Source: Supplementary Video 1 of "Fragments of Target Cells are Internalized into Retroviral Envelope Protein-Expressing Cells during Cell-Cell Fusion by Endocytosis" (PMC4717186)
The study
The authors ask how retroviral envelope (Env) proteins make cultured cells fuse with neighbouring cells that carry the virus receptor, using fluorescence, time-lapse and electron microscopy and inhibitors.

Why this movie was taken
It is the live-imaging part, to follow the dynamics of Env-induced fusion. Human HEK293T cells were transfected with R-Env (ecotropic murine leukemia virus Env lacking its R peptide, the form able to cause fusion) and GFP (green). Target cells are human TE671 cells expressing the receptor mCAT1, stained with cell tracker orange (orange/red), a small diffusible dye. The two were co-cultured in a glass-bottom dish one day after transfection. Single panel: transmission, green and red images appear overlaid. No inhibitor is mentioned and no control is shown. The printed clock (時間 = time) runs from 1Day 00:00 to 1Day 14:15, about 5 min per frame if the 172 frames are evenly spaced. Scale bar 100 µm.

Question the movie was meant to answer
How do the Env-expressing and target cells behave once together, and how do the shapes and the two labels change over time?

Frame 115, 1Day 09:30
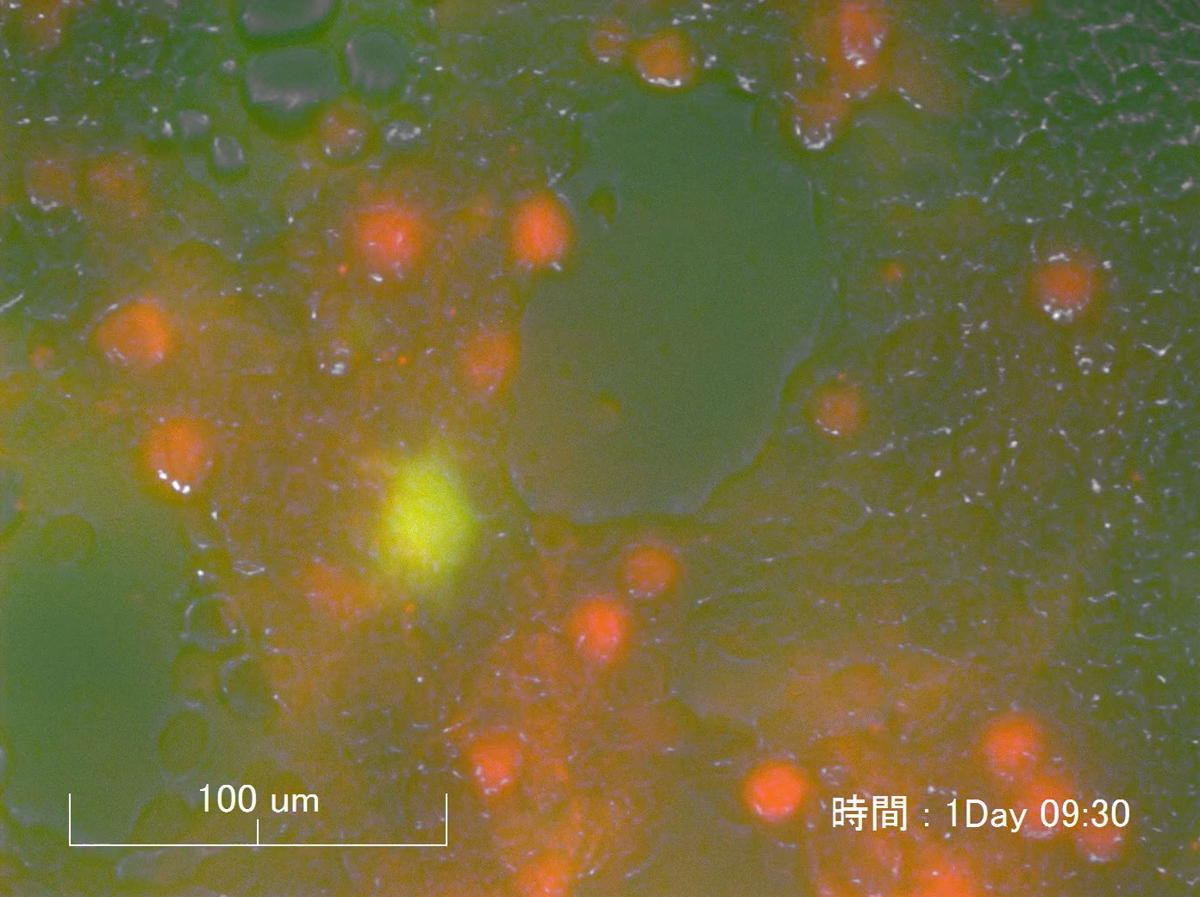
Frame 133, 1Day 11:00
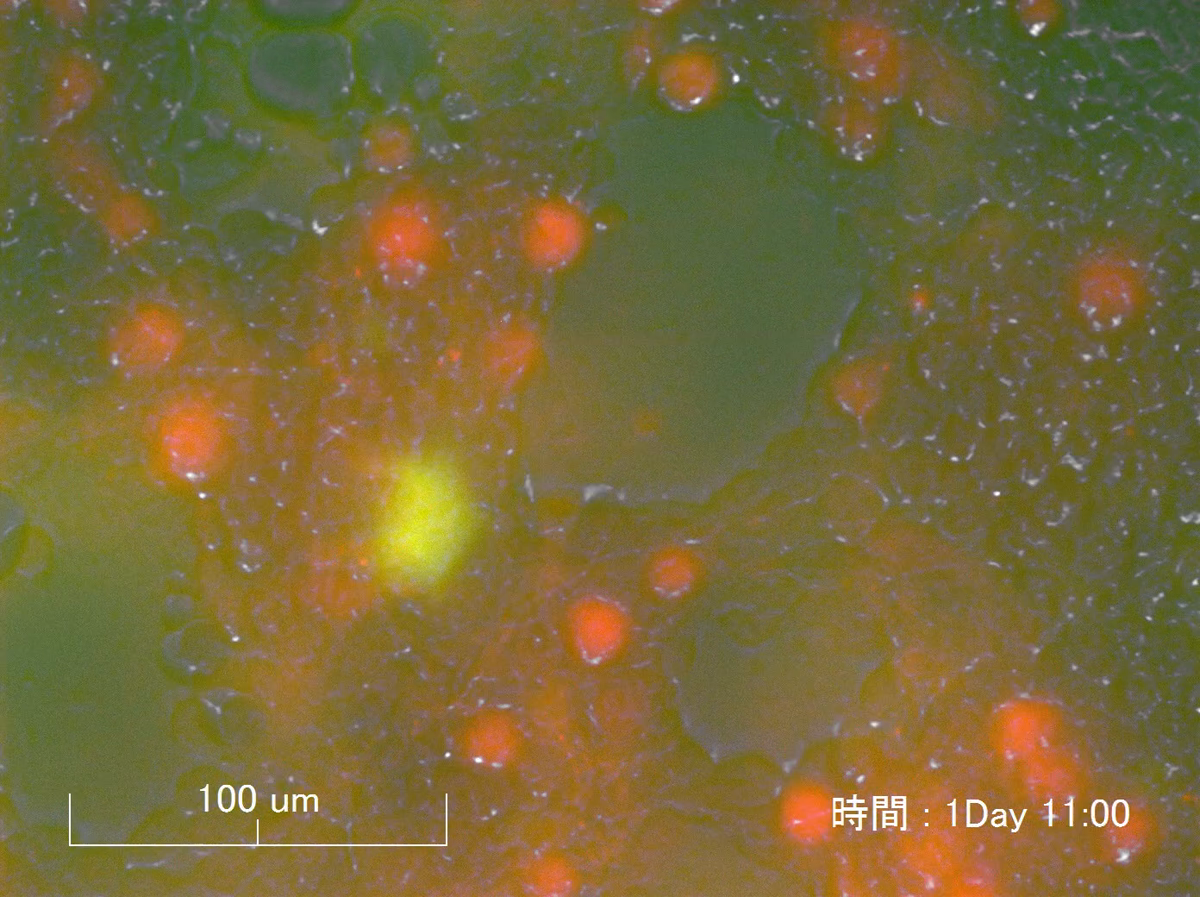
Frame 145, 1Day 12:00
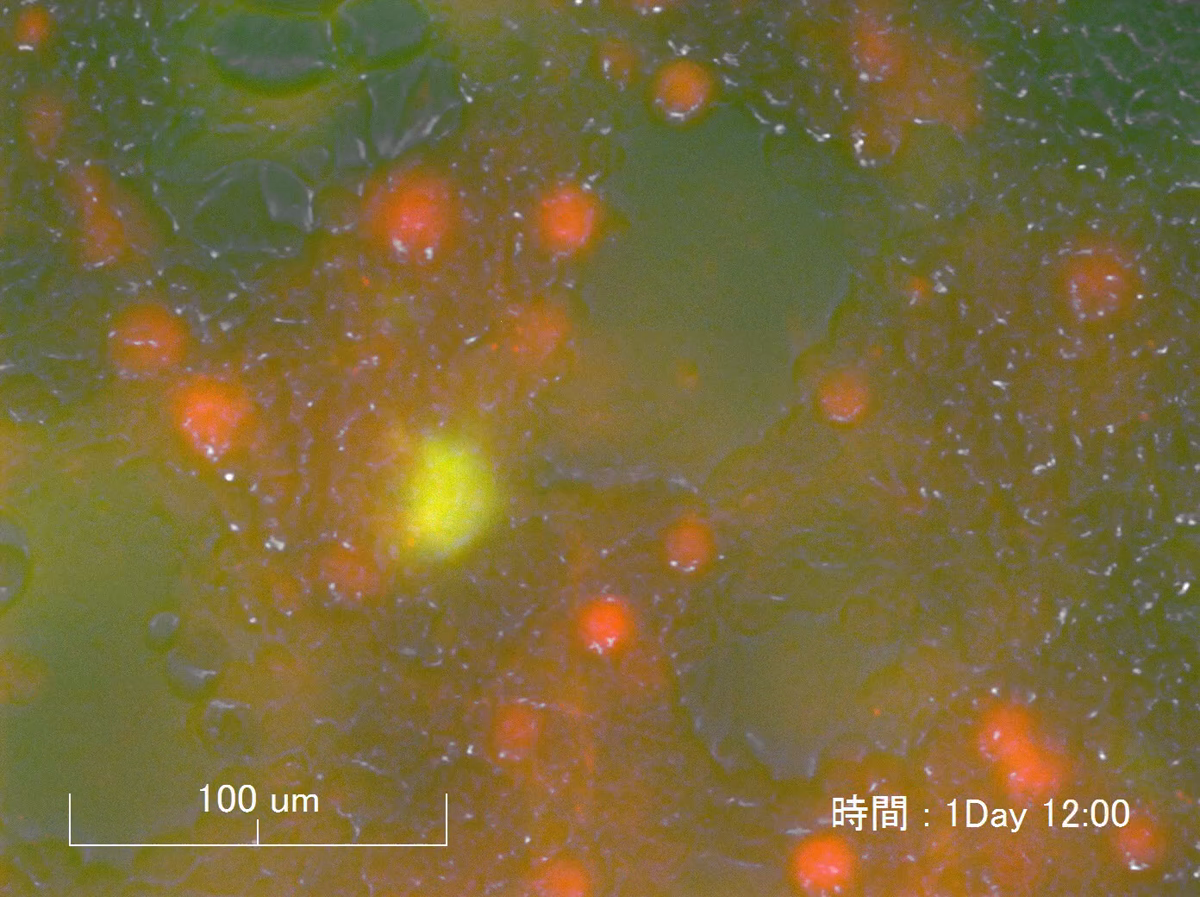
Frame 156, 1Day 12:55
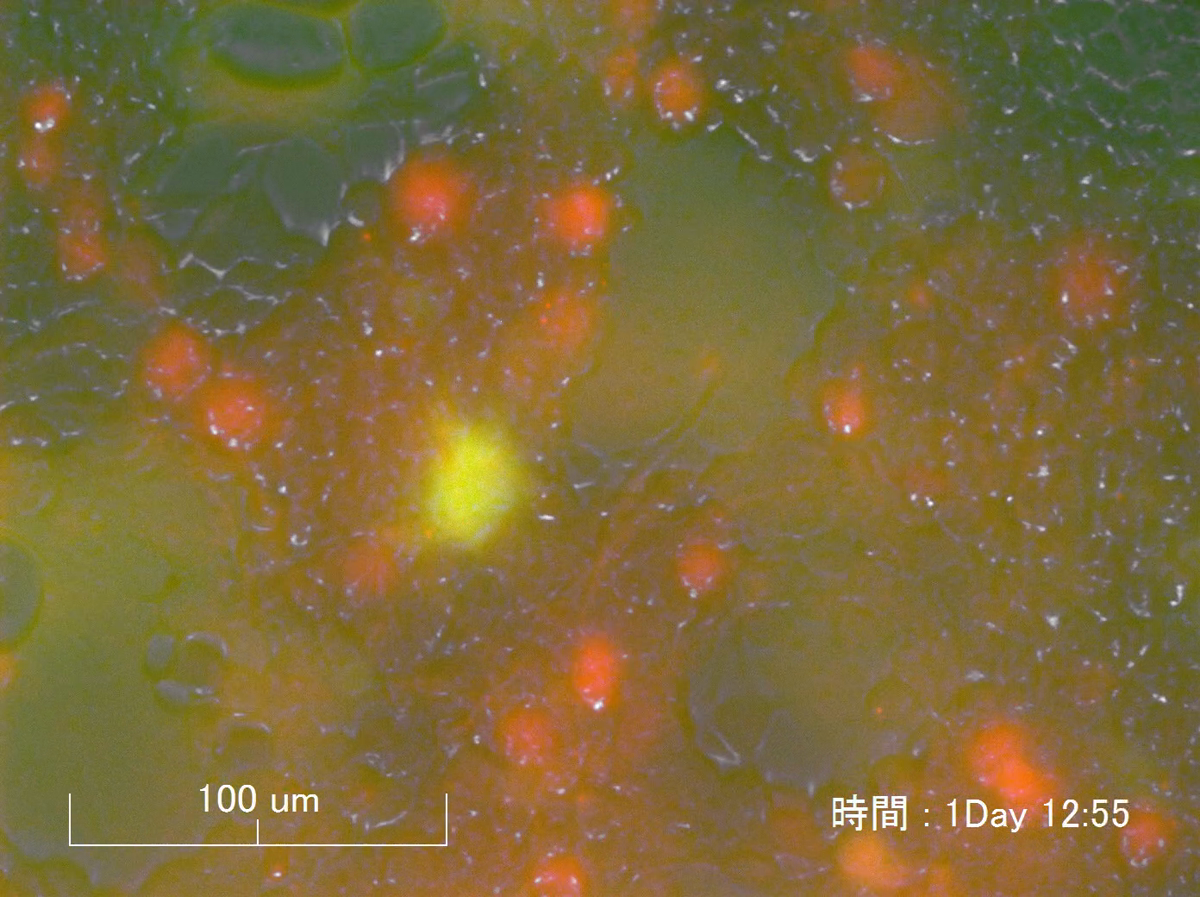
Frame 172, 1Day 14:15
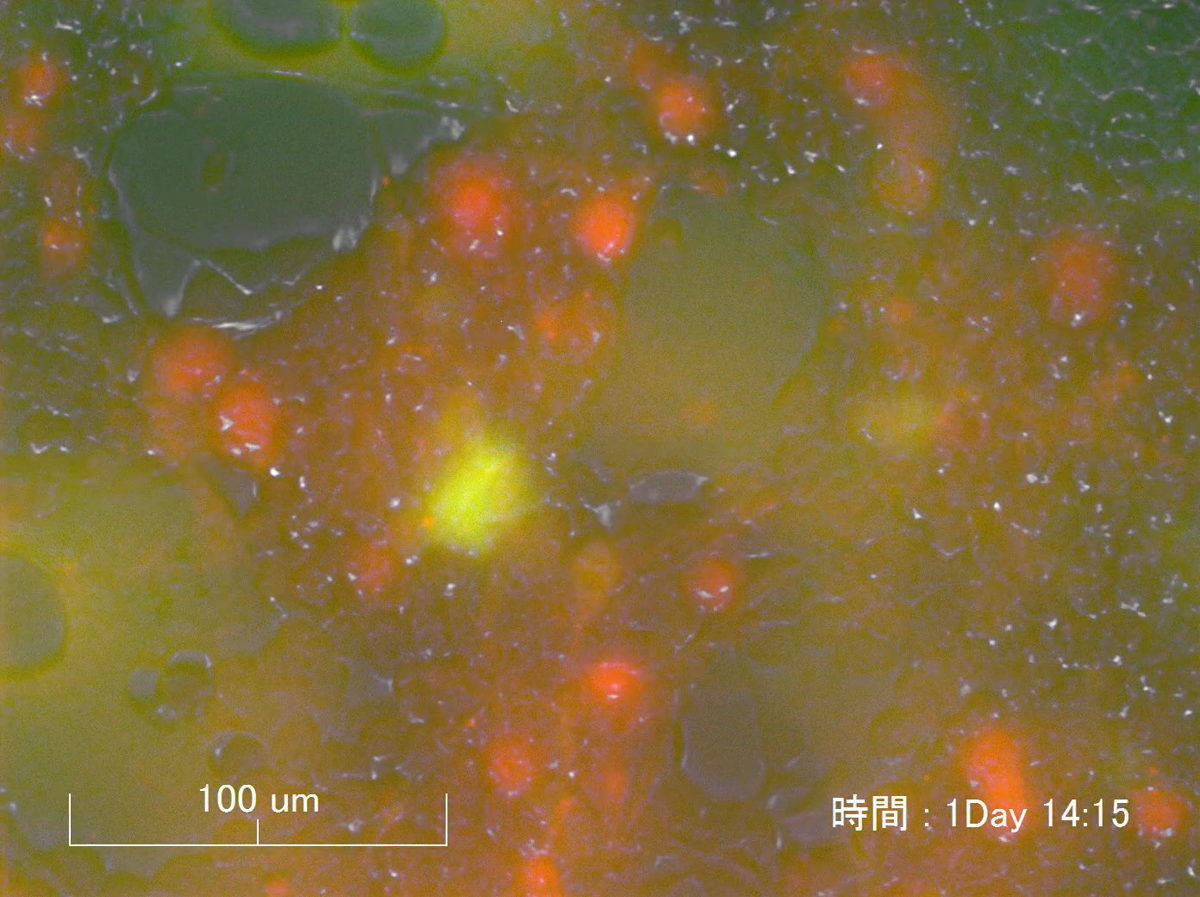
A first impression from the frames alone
The left tracker-rich territory moves as one unit toward the centre while the upper-left opening enlarges behind it. Seen: between 11:00 and 14:15 the merged cell, the two left targets, the two bright upper targets and the cell at the smooth-area border all shift the same way by roughly 15 µm (judged by eye against the scale bar). Targets on the far right shift little or slightly the opposite way, which argues against simple stage drift. The upper-left compartments lose their partitions during the same period and the central smooth area appears to narrow. Inference: a mechanically connected, possibly syncytial, sheet is contracting and tearing its weak edge. The notes described local openings and stretch lines but not this coordinated motion.

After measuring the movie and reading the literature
Neighbouring cells converge on a narrowing smooth patch
Late in this one movie the cell layer on both sides of one flat, smooth patch, possibly a giant fused cell, draws in by roughly 6 to 15 micrometres as the patch narrows, while a thin layer to the upper left is pulled apart and opens.

The question was whether the dye-rich layer left of the smooth central area moves as one unit late in the movie, and whether this shows a sheet contracting and tearing. What cannot be tested comes first: there is one movie, no Env-negative field, no inhibitor and no force readout.

The motion is real. From 11:00 to 14:15, 10 of 16 tracked cells move toward the smooth centre, with or without drift subtraction. Five of the six named left-hand cells move about 12-16 µm mainly rightward; one follows poorly. Flow on the transmission image is +14 to +15 µm on the left and -5 to -8 µm on the right, and the red channel agrees. Drift cannot give opposite signs. Convergence is sustained only after frame 133. Six cells do not join: most of those below, one on the right, and the upper-left cell, which moves 16 µm the other way.

The first reader's mechanism needs changing. A contracting tracker-rich sheet should shorten internally; its strain is about zero or extensional, while the central zone is compressed by a quarter to 40 per cent. The centre is the strongest sink anywhere in the field in this window and not earlier. The other two smooth areas are not clear sinks, so this is one event, not a rule.

What the centre is remains inferred. Figure 1B outlines syncytia as similar smooth patches, and a spot inside moves with the left side, though it also moved earlier and may be debris. Its red and green far exceed the upper-left opening. But an apparent gap just below it is nearly as red, so haze explains part of that; the centre differs from that gap mainly in green. A syncytium is favoured, a closing gap or overgrowth is not excluded. Active contraction is more likely than any single rival but below even odds.

At the upper left, thin films become taut at frame 137, at flow onset, and tear mostly at 157-172, leaving a clean opening. This argues against tearing as the first cause, although thin areas were present before.

The source describes contact, colour change, merging and repeated fusion; the text and figures read do not mention this motion. The nearest opened paper models holes torn in monolayers by collective strain; others report late syncytial rupture or death. What is left as new is one measured example beside a probable viral syncytium. It needs many syncytia with nuclear and membrane labels, a myosin inhibitor and non-fusing R+Env controls.

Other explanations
1. The tracker-rich sheet itself contracts and tears its edge (first reader). For: shared motion, torn films. Against: strain inside the left territory is about zero or extensional. 0.15.
2. Neighbours spread inward to close a gap, or crawl over the smooth area. For: same kinematics; haze at the neighbouring apparent gap weakens the colour argument. Against: centre greener than that gap, interior spot moves with the left side. 0.3.
3. Upper-left tears first and the sheet recoils. For: cells diverge there; thin areas visible by 125-133. Against: most tearing (157-172) follows the fastest flow (139-151), and recoil does not explain leftward motion on the right. 0.1.
4. Retraction of a dying or light-stressed culture. For: last three hours, growing granularity, no control. Against: motion organised on one sink. 0.05 alone, but possible as the underlying cause.
5. Stage drift, focus or magnification change. Against: opposite signs on the two sides, late start, and the sink survives local mean subtraction. Under 0.03 as the explanation; some shared vertical drift exists.

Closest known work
Nearest opened: PMC13469578 (opened in part), model of spontaneous holes in confluent monolayers from strain made by collective motion, citing MDCK experiments. Same: collective motion opens a layer without outside force. Differs: no fusion, no shrinking smooth area.
PMC8384103 (opened): spike syncytia grow, bubble and rupture at about 12 h. Same: late syncytial instability. Differs: lytic death, no displacement of neighbours described.
PMC10940750 (opened in part): HERV-W Env syncytia, TE671 among the cells; death follows. No mechanics in passages read.
PMC5289631 (opened in part): small HIV T-cell syncytia are motile; not a sheet.
PMC4717186 (opened): source, fusion only.
PMC6224597 (abstract only): germline syncytium under actomyosin tension.
Left as new: one measured example of a layer converging on one probable viral syncytium while a nearby layer opens.

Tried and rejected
Stage drift: rejected by opposite signs and mean subtraction. Convergence throughout the movie: not found at 61-100 or 94-133. Contraction inside the left territory: not found in either channel, positive control passed. Smooth areas in general as sinks: came out against, 1 of 3. Colour as proof that the centre is not a gap: weakened by the apparent gap below it. Area segmentations in checks failed; a check is usable for width but not for late area. Interior spot before about frame 118: tracking score too low.

